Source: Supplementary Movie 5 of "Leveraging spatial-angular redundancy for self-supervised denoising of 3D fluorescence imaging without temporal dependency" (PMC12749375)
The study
The authors develop LF-denoising, a self-supervised network that removes photon noise from light field-type microscopy using several viewing angles of one frame rather than neighbouring time points. They test it in zebrafish, mice and Drosophila.

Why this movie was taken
It tests the method on neural recordings from a two-photon synthetic aperture microscope (2pSAM, 13 angles). A living adult female Drosophila brain (3-8 days old), exposed from the posterior head, expresses the calcium indicator jGCaMP7f under nSyb-Gal4. Three odors (3-octanol, 4-methylcyclohexanol, ethyl acetate) are given in pseudo-random order, 5 s each with 30 s intervals, 75 trials. Colour is a display scale for fluorescence. A title card fades into a view labelled Raw (scale bar 50 µm). Later, Raw is above and LF-denoising below (scale bars 100 µm), with ΔF/F0 traces at right (bars 2% and 100 s); some traces are enlarged near odor release. Printed clock: 866.7 s to 3436.6 s; the closing view is marked ×410.

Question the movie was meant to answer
How do the brain images and the calcium traces, including their timing around odor stimuli, compare before and after denoising?

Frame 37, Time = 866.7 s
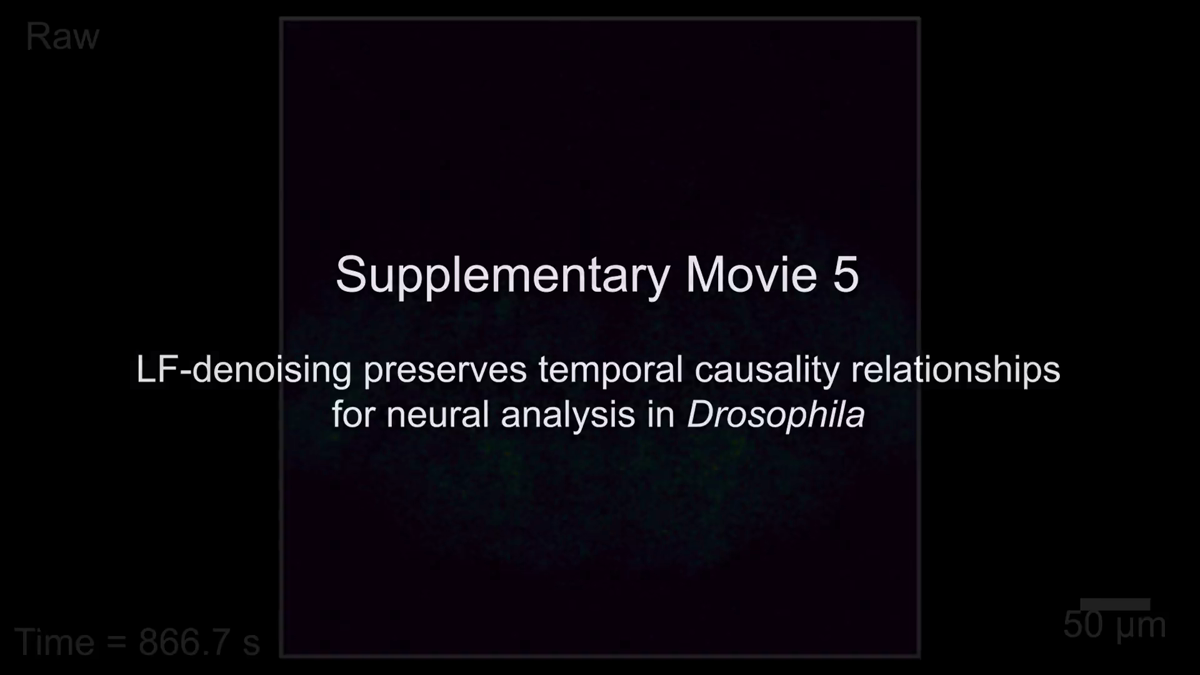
The system is the central brain of a living adult fly, in which nSyb-Gal4 drives jGCaMP7f in nearly all neurons. When a neuron fires, calcium enters through voltage-gated channels and binds the sensor, which brightens within tens of milliseconds and fades over hundreds, so fluorescence is a delayed, smoothed proxy for spiking. From other work, odor molecules activate receptor neurons in the antennae and maxillary palps, whose axons converge on antennal lobe glomeruli. Projection neurons then carry the signal to the mushroom body calyx, where Kenyon cells respond sparsely, and to the lateral horn. The posterior approach exposes the calyx side of this pathway. Three odors, repeated in pseudo-random order, should recruit overlapping but distinct neuron sets, and the order limits the fly's ability to anticipate the next odor. The experiment asks whether denoising, which borrows from viewing angles rather than neighbouring time points, keeps response onsets where the neurons put them.

At 866.7 s the brain shows only as a faint, broad, grainy patch with a few slightly brighter neuropil areas, still dimmed by the title fade. That brightness probably mixes sensor abundance, neuropil density and resting calcium. One frame cannot separate these from activity, so no odor response can be claimed yet.

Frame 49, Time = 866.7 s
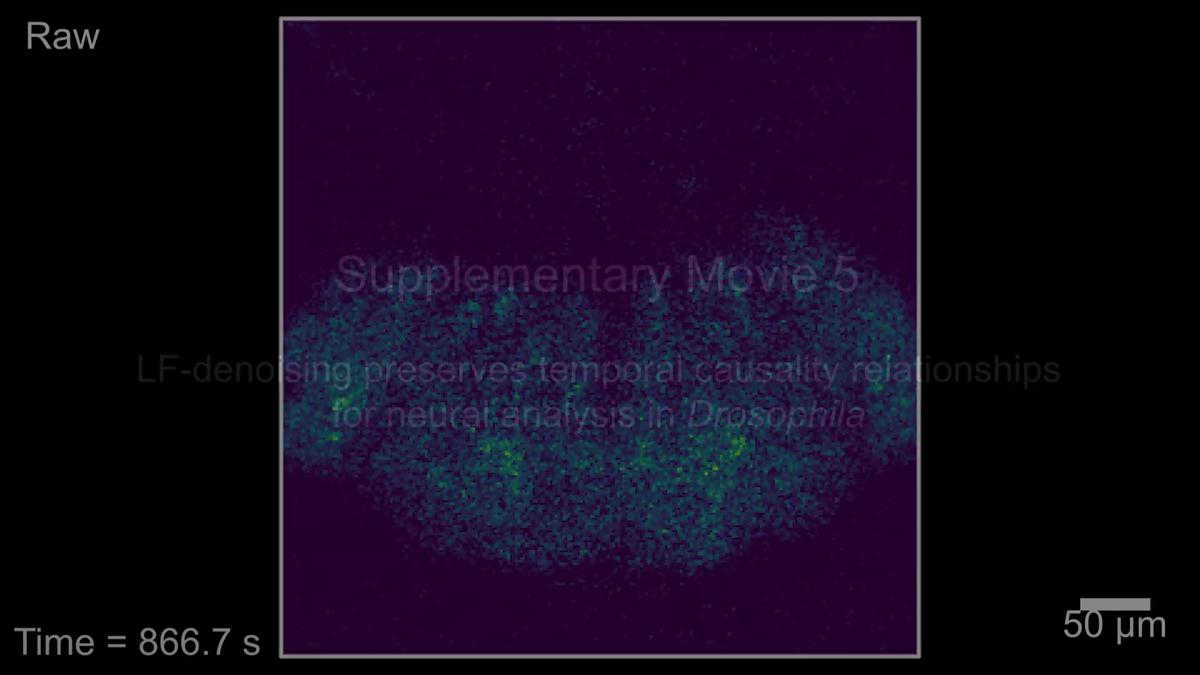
The neurons have not changed state: the clock stays at 866.7 s, and the brightening is the title fading out over a single held moment, not calcium entry. What becomes readable is where jGCaMP7f signal sits at that instant. The brain spans roughly 450 µm and reaches both sides of the field, with a darker midline between its two hemispheres. A brighter patch lies on each side of that midline, with another near one lateral edge and smaller spots elsewhere.

The roughly paired medial patches fit bilateral neuropils, where densely packed neurites and synapses would concentrate a pan-neuronal sensor. They could also reflect higher resting calcium, and their identity is uncertain without depth information. Their unequal brightness could come from a slightly tilted plane or too few photons as easily as from unequal activity. The pixel-scale grain is mostly photon noise, so single bright points should not be read as active neurons.

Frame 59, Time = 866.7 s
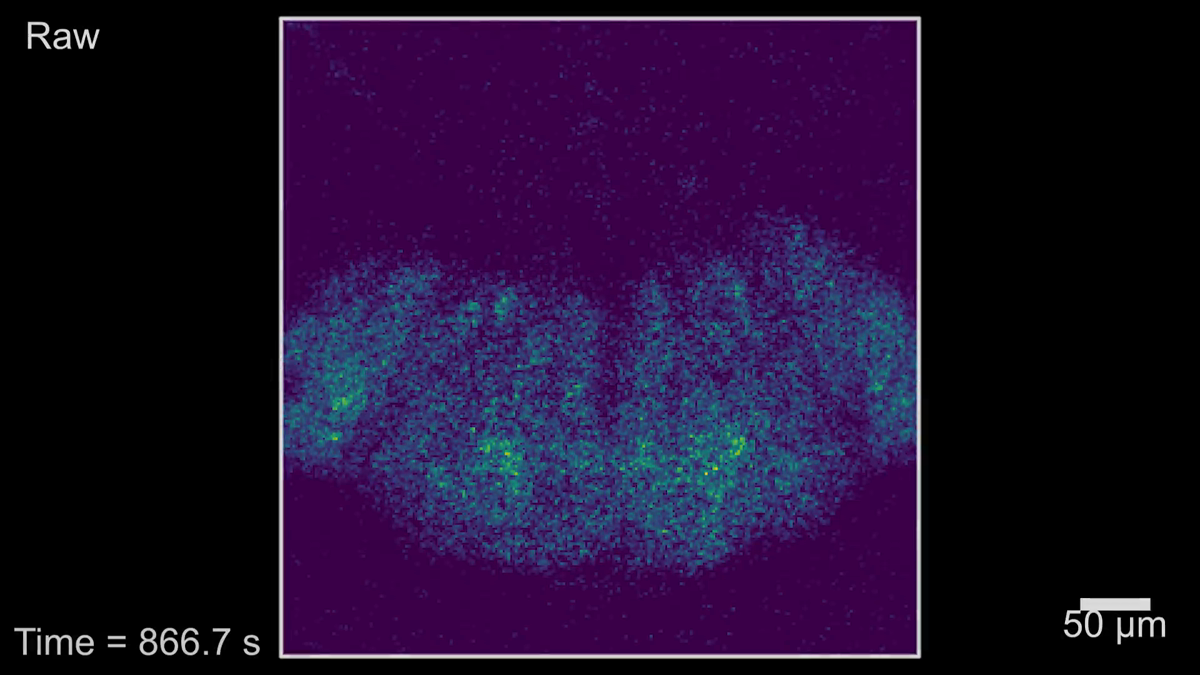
The neurons still show no change in activity: the clock stays at 866.7 s and the same speckles brighten together as the fade finishes, whereas a new exposure would redraw the photon noise. No calcium response or odor effect can be read from this interval.

The full-contrast view does sharpen the anatomy. Darker oblique seams set a lateral lobe apart from the central brain on each side, and both lobes are cut off by the field edge. These are probably the inner parts of the optic lobes, so the lateral bright patch noted earlier may belong to visual rather than olfactory neuropil. The earlier figure of about 450 µm is therefore the imaged width, not the full width of the brain. The midline cleft and seams are dim probably because they hold few labelled neurites, with glia, tracheae or gaps between neuropils instead, so dimness there need not mean silent neurons.

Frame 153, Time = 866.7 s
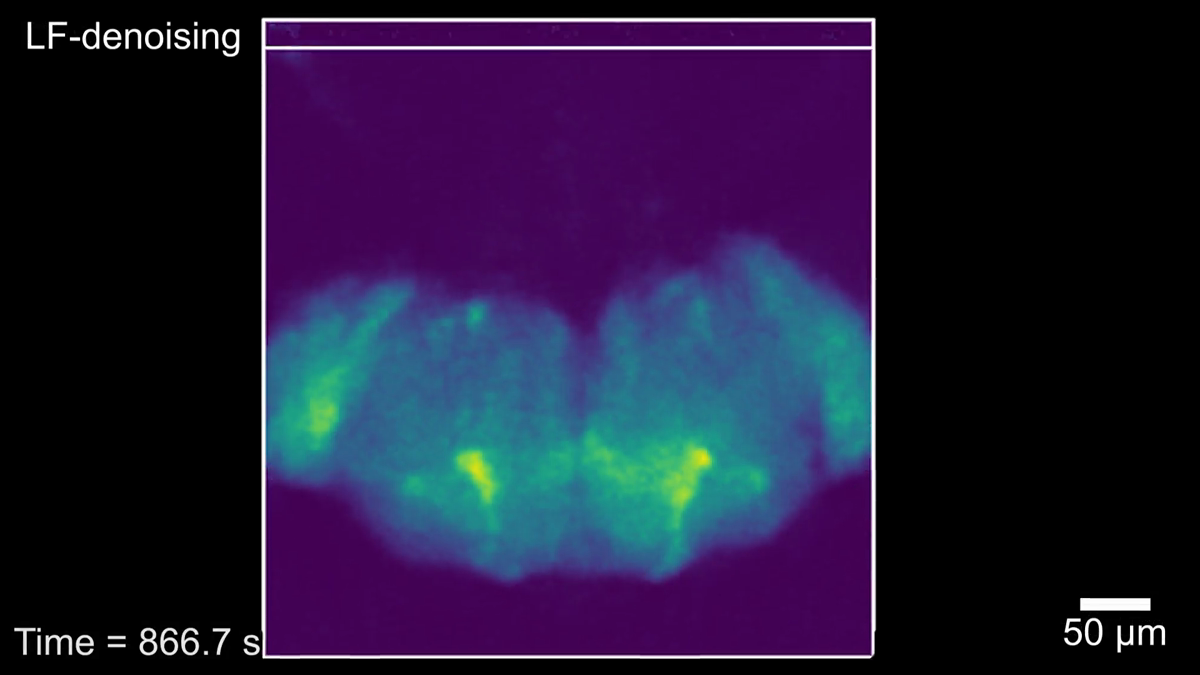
The neurons again report no new activity: the clock is still 866.7 s, so the sharper pattern, swept in across the raw view, is the denoised estimate of the same moment and not calcium rising. What emerges is how sensor signal is packed among the neuropils. The paired patches resolve into compact bodies about 80 µm either side of the midline, each with a thin extension toward the nearby brain margin, and one also has a broad band reaching the midline.

Tracts of densely bundled axons would look like this, and the layout loosely resembles mushroom body lobes, where Kenyon cell axons run in parallel. That remains a guess, though a volume imaged with the same kind of microscope and posterior approach, about 80 to 180 µm deep, did include the vertical and medial mushroom body lobes [PMC12485117].

The left-right inequality survives denoising, which weakens the photon-shortage explanation but leaves tilt, expression and resting calcium open. The lateral patch is part of an elongated band, consistent with optic lobe neuropil. The seams now look shallower than my earlier note implied, with a clear gap mainly on one side.

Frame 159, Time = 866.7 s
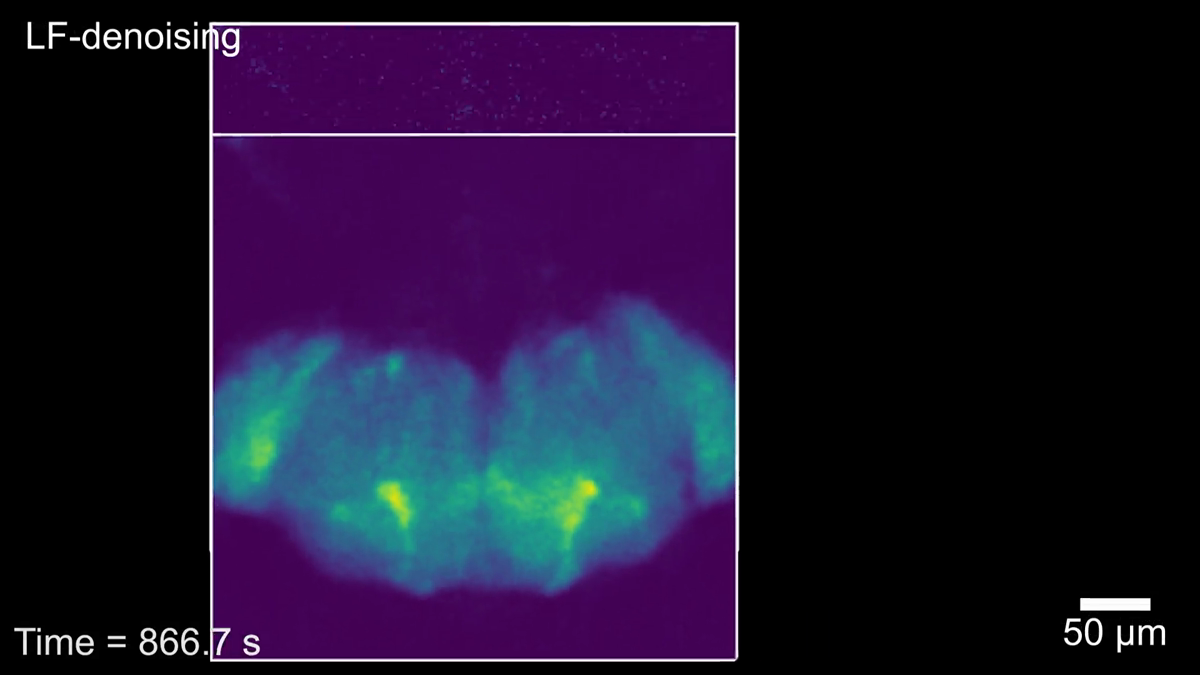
The neurons still report no change in activity. The clock stays at 866.7 s, and as the denoised view shrinks to make room for a second panel, the paired bodies, the medial band and the optic lobe bands keep the same positions and brightness relative to one another. The brain's apparent shrinkage is therefore not tissue movement, and it outpaces the fixed scale bar, so distances are best taken from the earlier view.

The second panel, emerging from behind, so far holds only sparse specks. They resemble the photon noise of the empty field beyond the brain in the raw view, where the denoised estimate of the same field is nearly blank, so they are probably detector events and not labelled neurons. Both panels are flat pictures, so nothing here reveals the depth of the paired bodies. The guess that they are bundled Kenyon cell axons in the mushroom body lobes is neither strengthened nor weakened. Their unequal brightness also remains unexplained, and an odor response needs the clock to advance.

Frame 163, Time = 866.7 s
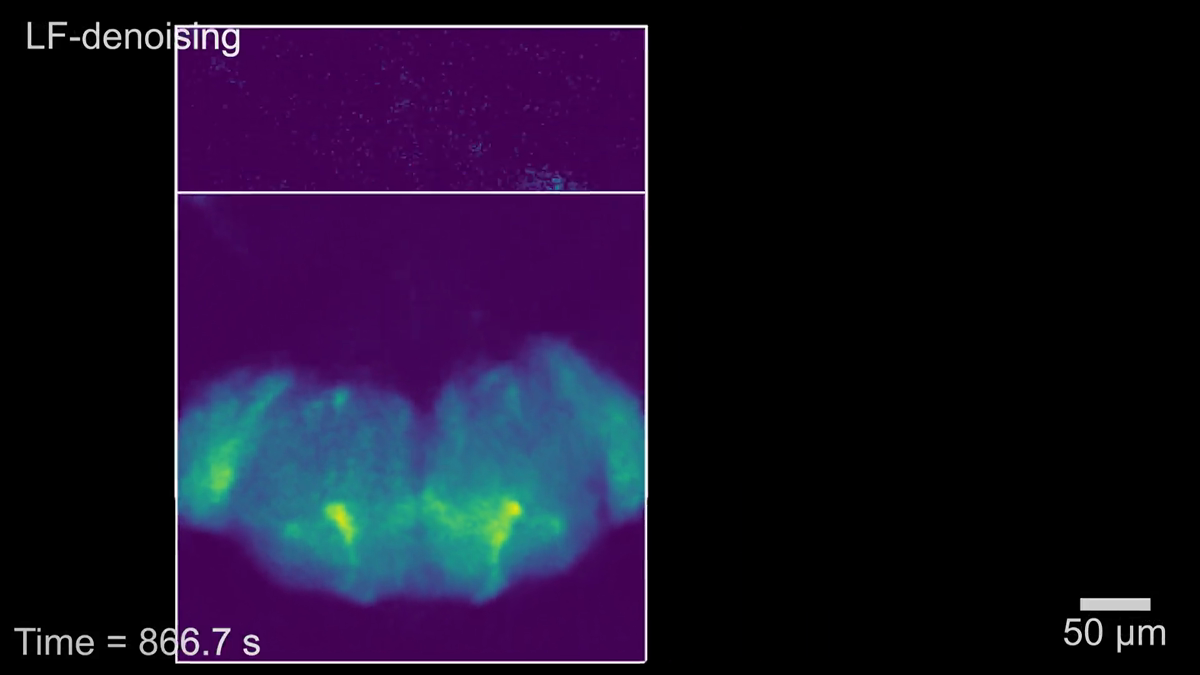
The neurons report no new activity: the clock is still 866.7 s, and the paired medial bodies, the band reaching the midline and the optic lobe bands keep their relative brightness and layout while the view keeps shrinking. The unequal medial bodies therefore still describe one instant of sensor abundance and resting calcium, not a response developing on one side.

The one addition is a small cluster of weak specks at the lower edge of the emerging panel. Independent photon noise should not gather in one patch, so the cluster probably comes from tissue. It lies where the farther-reaching hemisphere has its tip in the raw view seen earlier, so the panel is probably that raw view returning and the cluster the margin of labelled brain. It adds no new neuropil and says nothing about calcium, and the depth of the possible mushroom body tracts remains unresolved.

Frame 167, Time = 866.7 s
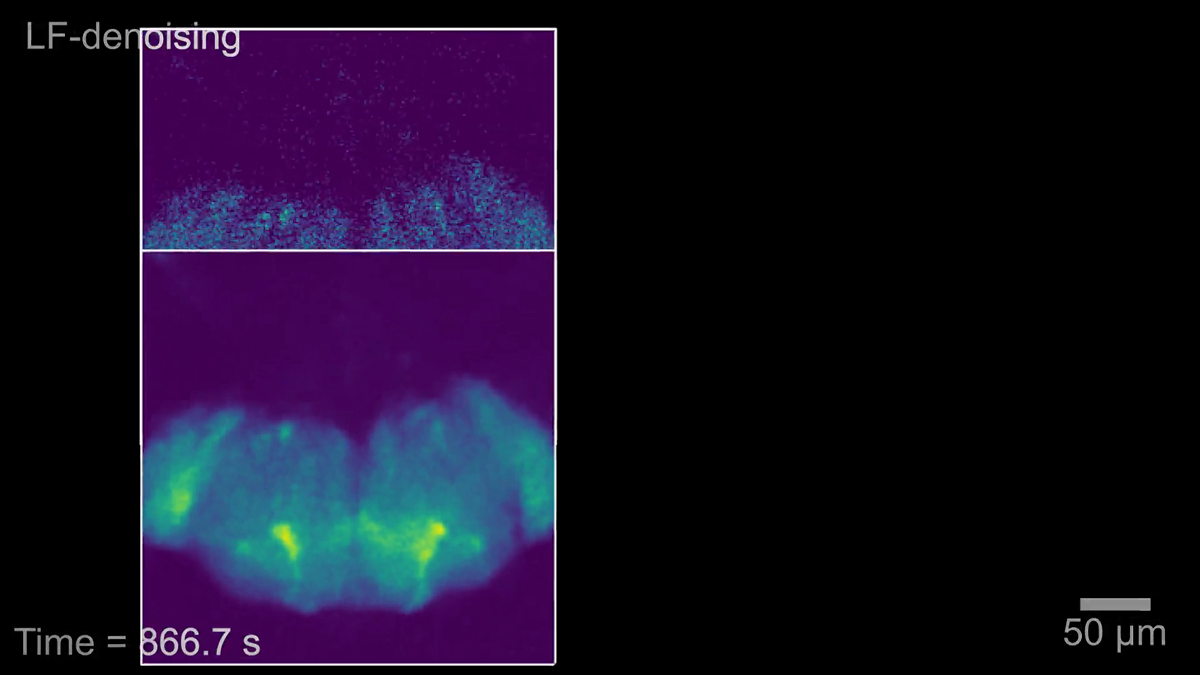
The neurons report no new activity, with the clock still at 866.7 s, but two estimates of that single moment can now be compared. The upper panel reveals a grainy brain margin with the same midline notch, the same farther-reaching hemisphere and the same small bright spot beside the notch as the denoised brain below. It is almost certainly the raw view, so the first cluster of specks was the tip of that hemisphere and is labelled neural tissue.

Finding the notch and small spot in both panels suggests that they reflect real sensor distribution, not structure invented by denoising. The spot may be a compact neuropil or cell-body cluster rich in jGCaMP7f, or one with higher resting calcium. The putative mushroom body tracts are not yet exposed in the raw view.

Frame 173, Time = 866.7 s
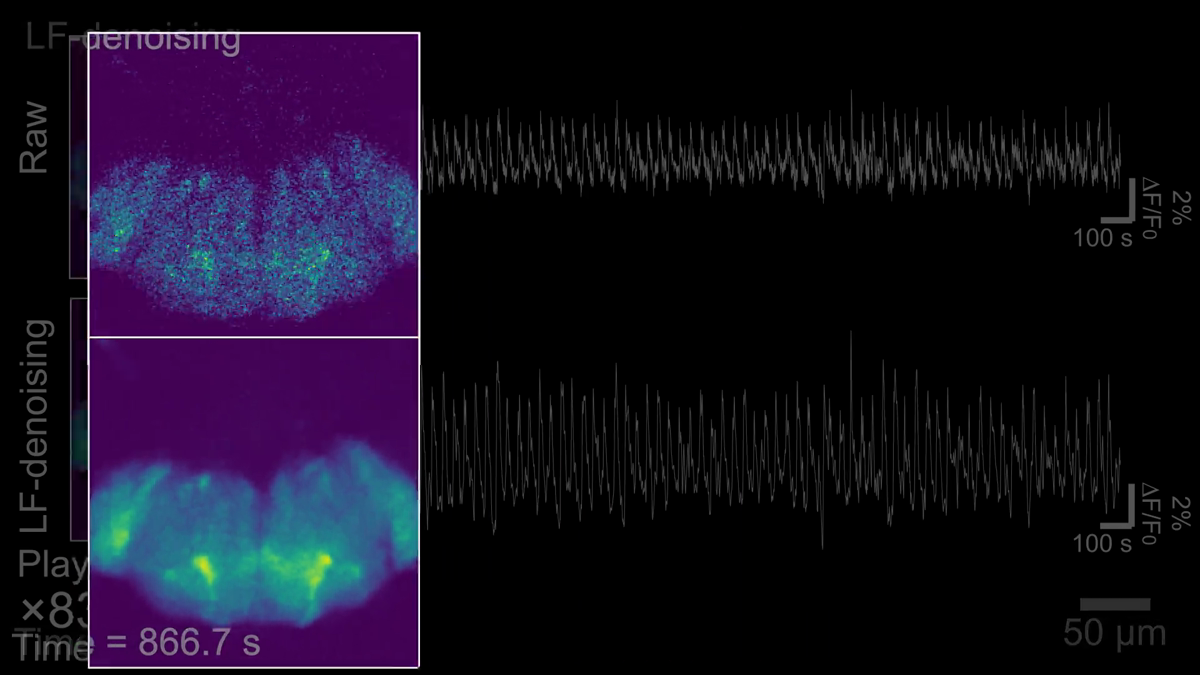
The neurons in the held image are still at 866.7 s, but the fading-in traces summarise most of the session and give the first evidence of repeated activity. Calcium rises and falls about every 35 s, judged against the 100 s bar, matching the 5 s odor plus 30 s interval. This probably reflects odor-evoked firing followed by calcium clearance. Without odor marks or a named region, the onsets and the cells involved stay open. Peaks continue to the end with varying height, so the response does not fade out; odor identity, adaptation or internal state could vary it.

Denoised swings are roughly twice the raw ones. Since the neurons are the same, this cannot mean more calcium; a noise floor inflating raw F0 may contribute.

The raw brain now reveals the paired medial bodies as loose clusters of bright pixels, unequal in the same direction. The network therefore did not invent them, though their mushroom body identity remains a guess.

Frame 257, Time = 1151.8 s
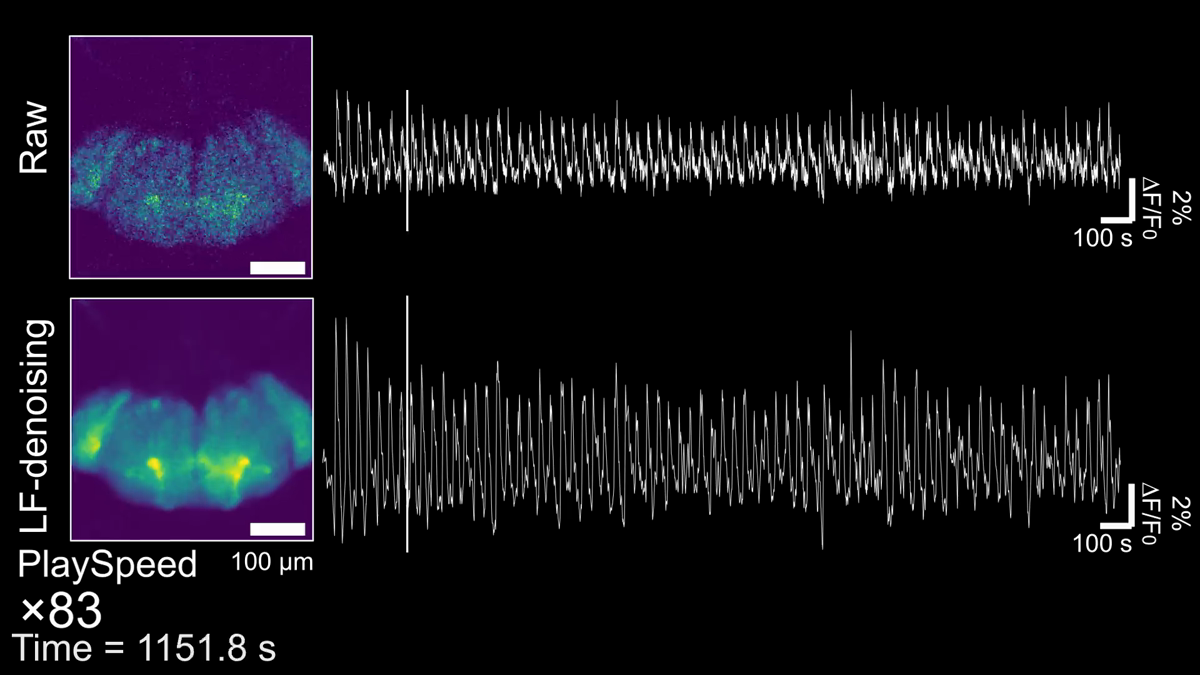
The neurons are now shown through real time, and their calcium keeps cycling about every 35 s, fitting one odor trial per cycle. The newly exposed start of the traces reveals that the first four or so swings are the largest. They reach about 10% peak to trough after denoising, then drop over a few trials to a lower, variable level. My earlier remark that the response does not fade needs this qualification. The drop appears in raw and denoised traces alike, so the network probably did not create it. Receptor adaptation, central habituation or falling arousal could weaken the drive, but a run of strongly driving odors would look similar. Bleaching alone is less likely, because ΔF/F0 normalises to baseline and later peaks partly recover.

The images carry the same rhythm. The half of the central brain holding the paired medial bodies, away from the midline notch, brightens about every 35 s, by nearly a quarter in the first response and roughly 10% on average. The notch side and the optic lobe bands change by only a few percent, so a purely uniform light or display fluctuation is unlikely. In other fly recordings odors drive the mushroom body, lateral horn and most dorsal neuropils [PMC6395010], so the responding half is probably dorsal. At 1151.8 s it is in its dim phase.

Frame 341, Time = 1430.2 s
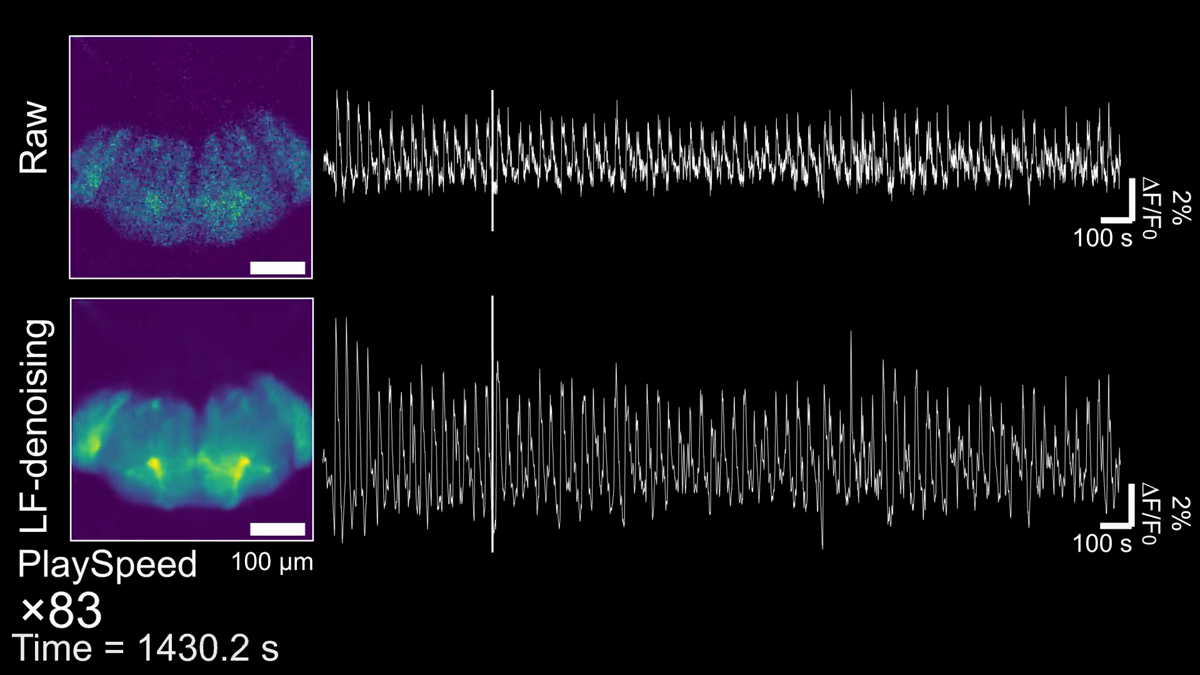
The neurons have settled into a steadier rhythm. Over these 278 s calcium completes about eight cycles, and denoised swings mostly stay near 6% peak to trough, without continuing the early decline. Whatever weakened the first responses has probably reached a balance, with each 30 s pause restoring about as much responsiveness as the next odor removes. Fairly even heights despite changing odors suggest a shared component. That could be broad olfactory drive, or arousal and movement, which raise calcium brain-wide in other fly recordings [PMC6395010]. Without odor marks these cannot be separated.

The maps keep the same rhythm. The responding half of the central brain, with the paired bodies and the band reaching the midline, brightens by about 8 to 10% once per cycle and shows no clear lasting trend over the interval. At 1430.2 s it is dim, late in a cycle, so its lower brightness fits lower calcium. The optic lobe bands and the notch side again change by only about 2 to 4%, so the fluctuation is concentrated in one part of the brain, which argues against a purely uniform intensity change. No additional region lights up.

